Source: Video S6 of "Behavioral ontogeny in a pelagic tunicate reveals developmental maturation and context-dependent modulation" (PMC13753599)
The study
The authors film O. dioica larvae, juveniles and adults, track body points with DeepLabCut, and describe posture and movement with principal components, clustering and a hidden Markov model (HMM), which assigns stretches of behavior to numbered states, to compare behavior across life stages.

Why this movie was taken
It is an example of a larva in the HMM state called S1. The animal is from a wild-derived culture, untreated, and carries no fluorescent marker; larvae in the study were about 7-8 h after fertilization. In larvae the trunk is relatively large and ovoid and the tail projects posteriorly. Single panel, one animal, bright on a dark background. The tracking recordings used infrared dark-field light at 30 frames per second; whether this more magnified clip was taken the same way is not stated. The file has 200 frames; the printed clock runs from 00:00 to 00:21 (units not stated, probably min:s). Scale bar 100 µm.

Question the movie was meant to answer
What do the body and tail of a larva do while it is in this state?

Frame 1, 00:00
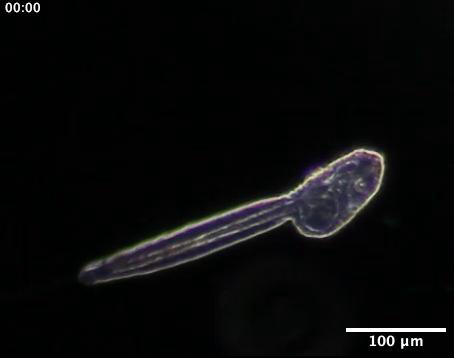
This is a whole *Oikopleura dioica* larva, a small chordate whose behavior comes almost entirely from its tail. The ovoid trunk, about 110 µm long, houses organs that are still forming at this age. The small ring-shaped structure near its front end may be the statocyst, the gravity sensor of the brain, but one frame cannot settle that. The tail is about twice as long as the trunk, and the paired lines along its middle most likely mark the borders of the notochord, a flexible rod that resists shortening.

In this species, bands of muscle cells flank the notochord, and motor neurons of the caudal ganglion and nerve cord drive them. When one side contracts, the stiff rod turns the shortening into a bend; alternating sides produces swimming strokes. The study asks which of these movements the immature circuit generates, and this clip shows the behavior grouped as state S1.

At this moment the larva holds its tail nearly straight behind the trunk, with only a slight curve, so neither muscle band is visibly bending it. The crisp outline of the tail suggests little or no movement during the exposure. That fits rest, but also a brief pause between bends, which only later frames can separate.

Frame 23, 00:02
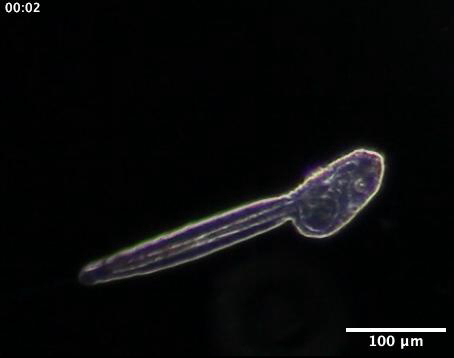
The larva stays at rest. Its tail keeps the same nearly straight, slightly curved line behind the trunk, and the angle at the tail base does not change. If the clock reads seconds, this quiet has lasted about two seconds, far longer than one tail-beat cycle in swimming oikopleurids. This weakens the idea of a brief gap between alternating strokes and favors a true pause in motor output, although a longer gap between isolated bends is still possible.

The trunk also neither shifts nor turns, so no unseen flick is likely to have pushed the animal. Most simply, the motor neurons are not driving either muscle band enough to bend the tail, and the elastic notochord holds the tail extended without effort. Balanced, steady tension on both sides could look the same, and the movie does not record nerve or muscle activity directly.

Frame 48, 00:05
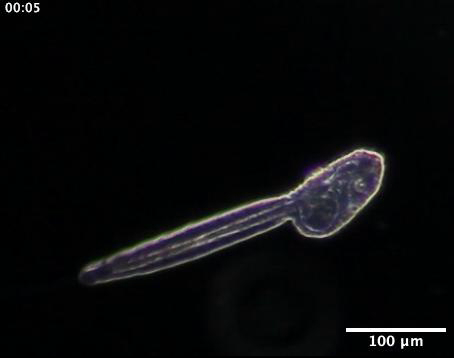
The larva remains quiescent. Through clock 00:05 the tail makes no stroke and keeps its angle to the trunk; its tip has crept only about half a micrometre toward the side on which the rear trunk bulges. If the clock reads seconds, the stillness now spans about five seconds, which makes a sustained pause in swimming output more likely than a gap between isolated bends, though bends spaced still further apart remain possible.

The water around it is not still. A large out-of-focus particle beside the tail and several faint specks near the trunk all drift tailward, the large one by about 12 µm over these five seconds, while the larva keeps its place. An animal hanging free would probably be carried along, so this one is probably resting on, or held by, a surface or attachment; the movie does not show which. Stillness alone cannot say whether the motor circuit is silent because it is immature, is pausing between active bouts, or is being inhibited. A later spontaneous bend would show that the circuit and muscle can work.

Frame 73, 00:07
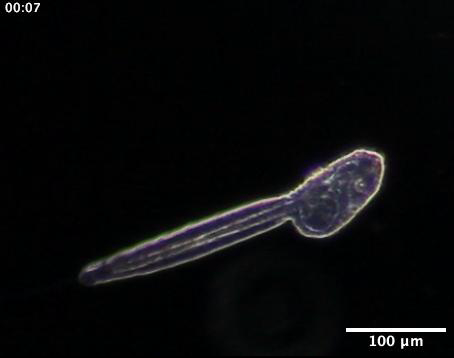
The larva is still at rest through clock 00:07, with no tail stroke and no visible turn or drift of the trunk. The far end of the tail keeps creeping the same way, now less than a micrometre in total, far too slowly and smoothly for a twitch. If the clock reads seconds, the pause has lasted about seven seconds. That further favors sustained quiet in the swimming output over a gap between strokes; a flick could hide only if it began and fully recovered in the roughly 0.1 seconds between frames.

The inside of the trunk is quiet too: the small ring near the front and the rounded outline of the rear compartment keep their shape and place, so no visible body-wall squeeze or organ contraction accompanies the resting tail. In this species feeding begins only at about 10 hours after fertilization, when organ formation is complete (PMC7921577), so pumping or feeding movements are probably not yet expected, and fine ciliary beating would not show at this scale. The stillness therefore does not separate an inhibited motor circuit from one that is simply not firing.

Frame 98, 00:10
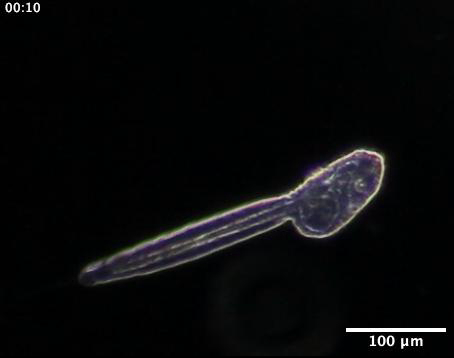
The larva stays quiescent through clock 00:10: the tail makes no stroke, its base keeps its angle, and the body shows no visible drift or turn. If the clock reads seconds, the pause now covers about ten seconds, nearly half the clip. This makes it more likely that S1, at least in this example, is a resting posture rather than a slow series of bends.

The resting posture is not perfectly fixed, however. The outer half of the tail has swung steadily by about 1 µm at the tip, roughly 0.1 µm per second, which leaves the nearly straight tail, if anything, slightly straighter. Both edges of the tail tip shift together, so this is a real displacement rather than a change of focus. A stroke would be far faster and larger. Slow elastic straightening by the notochord, fading of weak muscle tone, the surrounding flow pressing on the tail, or a slight roll of the animal could each produce it. Why the motor circuit is quiet remains unresolved.

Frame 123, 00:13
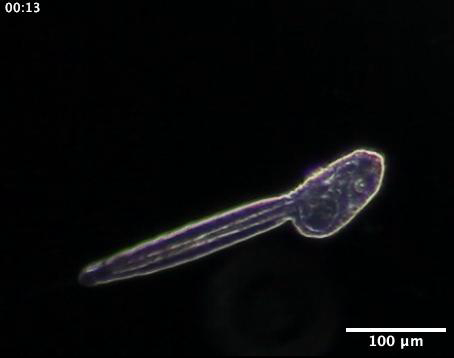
The larva remains quiescent through clock 00:13. The tail makes no stroke, its angle to the trunk holds, and only the slow creep of its tip continues, now about 1.3 µm since the start. If the clock reads seconds, about thirteen seconds have passed without a visible swimming stroke, which further supports a sustained rest in this example of S1.

The long stillness raises the question of whether the animal could move at all. Its tissues look intact: the trunk and tail keep smooth, continuous outlines, the notochord borders stay sharp, and there is no swelling or breakdown of the surface. That fits a healthy resting larva better than a deteriorating one, but an intact outline does not prove that the muscles can contract. Pauses of this length are compatible with working muscle: in the study's larval tracking movie (Video S1), one larva stayed in place for about 45 seconds with its tail extended and then swam off. For this animal only a later movement would show it directly. Its motor neurons are probably silent or below the level needed to bend the tail, and the movie cannot tell why.

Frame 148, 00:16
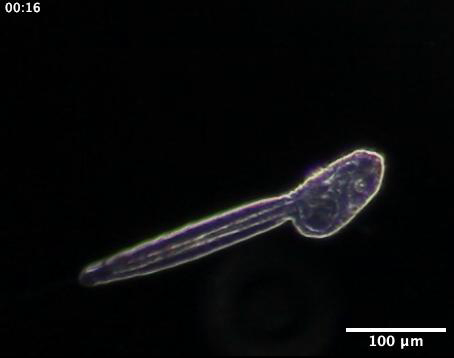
The larva remains quiescent through clock 00:16: the tail base holds its angle, and the trunk and its internal outlines stay in place. If the clock reads seconds, the rest now spans about sixteen seconds. Neither muscle band makes a stroke, even briefly, between successive frames about 0.1 seconds apart, which further weakens the idea of widely spaced flicks. The tail tip alone keeps its slow, even creep, now about 1.5 µm in all.

Such a pause probably costs the animal little. In this species juveniles expand the house and start feeding only after the tail shift, at about 10 hours (PMC7921577), so a larva of this age presumably lives on maternal reserves and need not beat its tail to pump food-bearing water, as older animals do inside the house. Saving energy is therefore a plausible benefit of resting, but the movie does not test it. It also still cannot tell a motor circuit that is silent from one that is actively inhibited.

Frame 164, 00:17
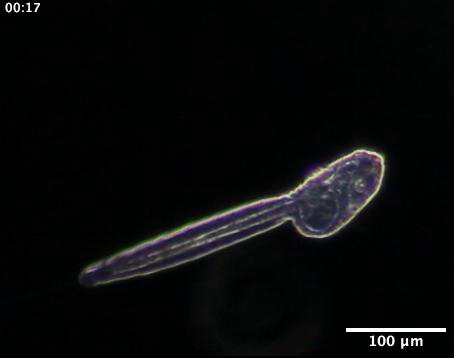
The larva stays quiescent through clock 00:17: neither muscle band makes a stroke, the tail base keeps its angle, and the trunk's internal outlines hold still. If the clock reads seconds, the rest now spans about seventeen seconds, consistent with S1 being a sustained rest in this example.

The surroundings again bear on what holds the animal in place. The large out-of-focus particle, which had almost stopped since about 00:05, is moving tailward again at several micrometres per second, while the fainter specks continue their steadier tailward drift. Because particles of different focus, on both sides of the animal, share this direction, the water around the larva is probably moving as a whole, and the larva is not being carried along. This supports the earlier idea that it rests on or is held by something. The particles may still lie above or below it, however, so contact is not proven. The larva shows no visible motor response, and whether its circuit is silent or inhibited remains open.

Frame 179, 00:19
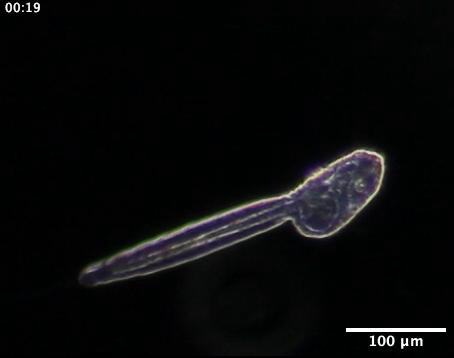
The larva remains quiescent through clock 00:19: neither muscle band makes a stroke, the tail base keeps its angle, and the trunk's internal outlines stay in place. If the clock reads seconds, the rest has lasted about nineteen seconds, most of the clip.

The out-of-focus particle keeps drifting toward the tail-tip end at about 7 µm per second, without an obvious jerk or reversal. A tail stroke would probably stir the nearby water and disturb that path, so the smooth drift adds modest support for there being no missed flick, though the particle may lie too far away to feel one. The tail tip's own creep stays slow and even while this particle moves faster than before, so the two are not simply linked.

If the drift reflects flow that also reaches the larva, it does not trigger swimming. Appendicularians have mechanosensory Langerhans cells on the rear trunk that trigger an escape response when stimulated (PMC3682859), but a flow this gentle may be too weak a stimulus, and those cells may not yet work at this age. The movie does not test responsiveness, so the cause of the motor quiet remains open.

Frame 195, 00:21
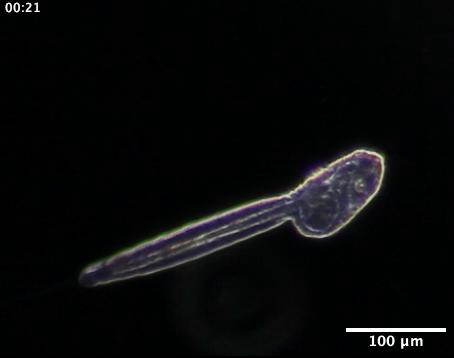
The larva stays quiescent to clock 00:21: neither muscle band makes a stroke, and the trunk stays in place while the out-of-focus particle keeps drifting toward the tail-tip end. In this example, then, S1 is a sustained rest with the tail extended and nearly straight. Its tip has crept about 1.9 µm since the start, too slowly for swimming. Most simply, motor drive stays too low to produce a stroke while the notochord passively holds the tail out.

A very faint thread continues for at least 50 µm beyond the tail tip and has been there since the start. As the tip crept sideways the thread moved with it, its visible far part by about twice as much, so it is probably attached to the tail and not fixed anywhere along its visible length. It also points the way the particles drift. A strand trailing in the flow fits this better than a taut tether, though an anchor farther away cannot be excluded, and what the strand is made of is unknown.

The spontaneous bend that would have shown a working circuit and muscle never came. This clip therefore cannot separate a pause between active bouts from active inhibition or immaturity. Seeing the same larva enter or leave S1, or respond to touch, would help to tell them apart.

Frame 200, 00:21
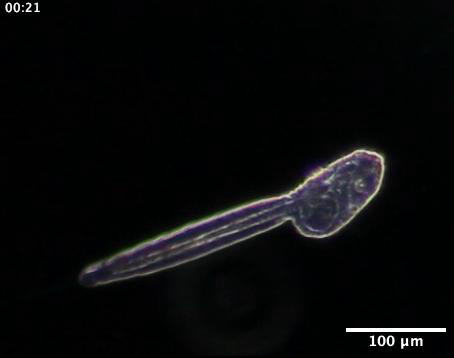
The larva stays quiescent through the last half second or so of the clip. Frame by frame, neither muscle band makes a stroke, the tail base keeps its angle and the trunk's internal outlines hold still. If the clock reads seconds, these frames are about a tenth of a second apart, so a bend would have had to start and fully recover within that gap to be missed. Motor drive therefore probably remains too low to produce a stroke.

The out-of-focus particle shifts slightly further toward the tail-tip end while the larva keeps its place, so something probably still holds the animal. The thread beyond the tail tip is too faint to follow in any single frame here, and nothing suggests that it has been lost or pulled tight; contact with a surface remains the simpler explanation. Nothing here changes the reading of S1 in this example as a sustained, nearly straight-tailed rest of unknown neural cause.

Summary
An *Oikopleura dioica* larva moves by bending its tail: muscle bands flank a stiff, elastic notochord, and motor neurons excite them to produce strokes. That mechanism comes from other work; this movie shows it at rest. From clock 00:00 to 00:21 the tail stays extended and nearly straight, at the same angle to the trunk, and the animal neither travels nor visibly turns. No pair of successive frames, about 0.1 seconds apart, shows a stroke. The only change of posture is very slow: the outer half of the tail swings steadily by about 1.9 µm at the tip, roughly 0.1 µm per second, leaving the tail slightly straighter. Most simply, motor drive stays too low to produce strokes while the notochord passively holds the tail out, although weak, steady muscle tone could look the same.

The trunk shows no squeeze or clear organ movement, and the outlines of trunk and tail stay intact. Meanwhile a large out-of-focus particle and several faint specks drift tailward. The large one moves at first, almost stops between about 00:05 and 00:15, then goes on at about 7 µm per second. The larva does not follow, so it probably rests on, or is held by, something. Whether its motor circuit is silent, inhibited or immature remains unknown.

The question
In this example of S1, the larva does almost nothing with its body or tail: it holds the tail extended behind a motionless trunk and makes no stroke in any frame. The movie answers clearly for this animal and partly for the state. One clip cannot show how variable S1 is, how long its bouts last or how the larva enters and leaves it. The study's larval tracking movie (Video S1) includes one larva that stayed in place for about 45 seconds and then swam off, so a rest this long can be a pause between bouts, but this larva was not seen to leave it. A flick that began and recovered within about 0.1 seconds cannot be fully excluded, and neural cause and responsiveness were not tested.

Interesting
1. The larva stays fixed while the large particle moves roughly 50 µm and the fainter specks move about 20-50 µm. This could mean contact with a surface, making some of the stillness mechanical. A faint thread, visible for at least 50 µm beyond the tail tip throughout, moves with the tip and points the way the particles drift, so it looks more like a trailing strand than a taut tether. Confidence is high for the difference in movement but low for its cause, because the particles may lie at other depths. Side-view imaging with tracer beads at the larva's depth would test it.

2. The tail leaves the trunk at an offset, and its outer half creeps smoothly while the trunk front shifts by less than half a micrometre. This may be slow elastic straightening by the notochord, fading muscle tone, push from the flow or a slight roll of the animal. The creep is clear, its cause uncertain; its pace did not follow the large particle's stop and restart. Comparing posture before and after muscle relaxation, with calcium imaging of both muscle bands, would separate active from passive causes.

3. A small, blurred bump persists on one trunk margin near the tail. It could be adhering debris, leftover egg envelope or early secretion from the epithelium that later makes the house. Confidence is low, and an optical fringe is possible. Focal stacks and staining for cellulose or envelope material would help.

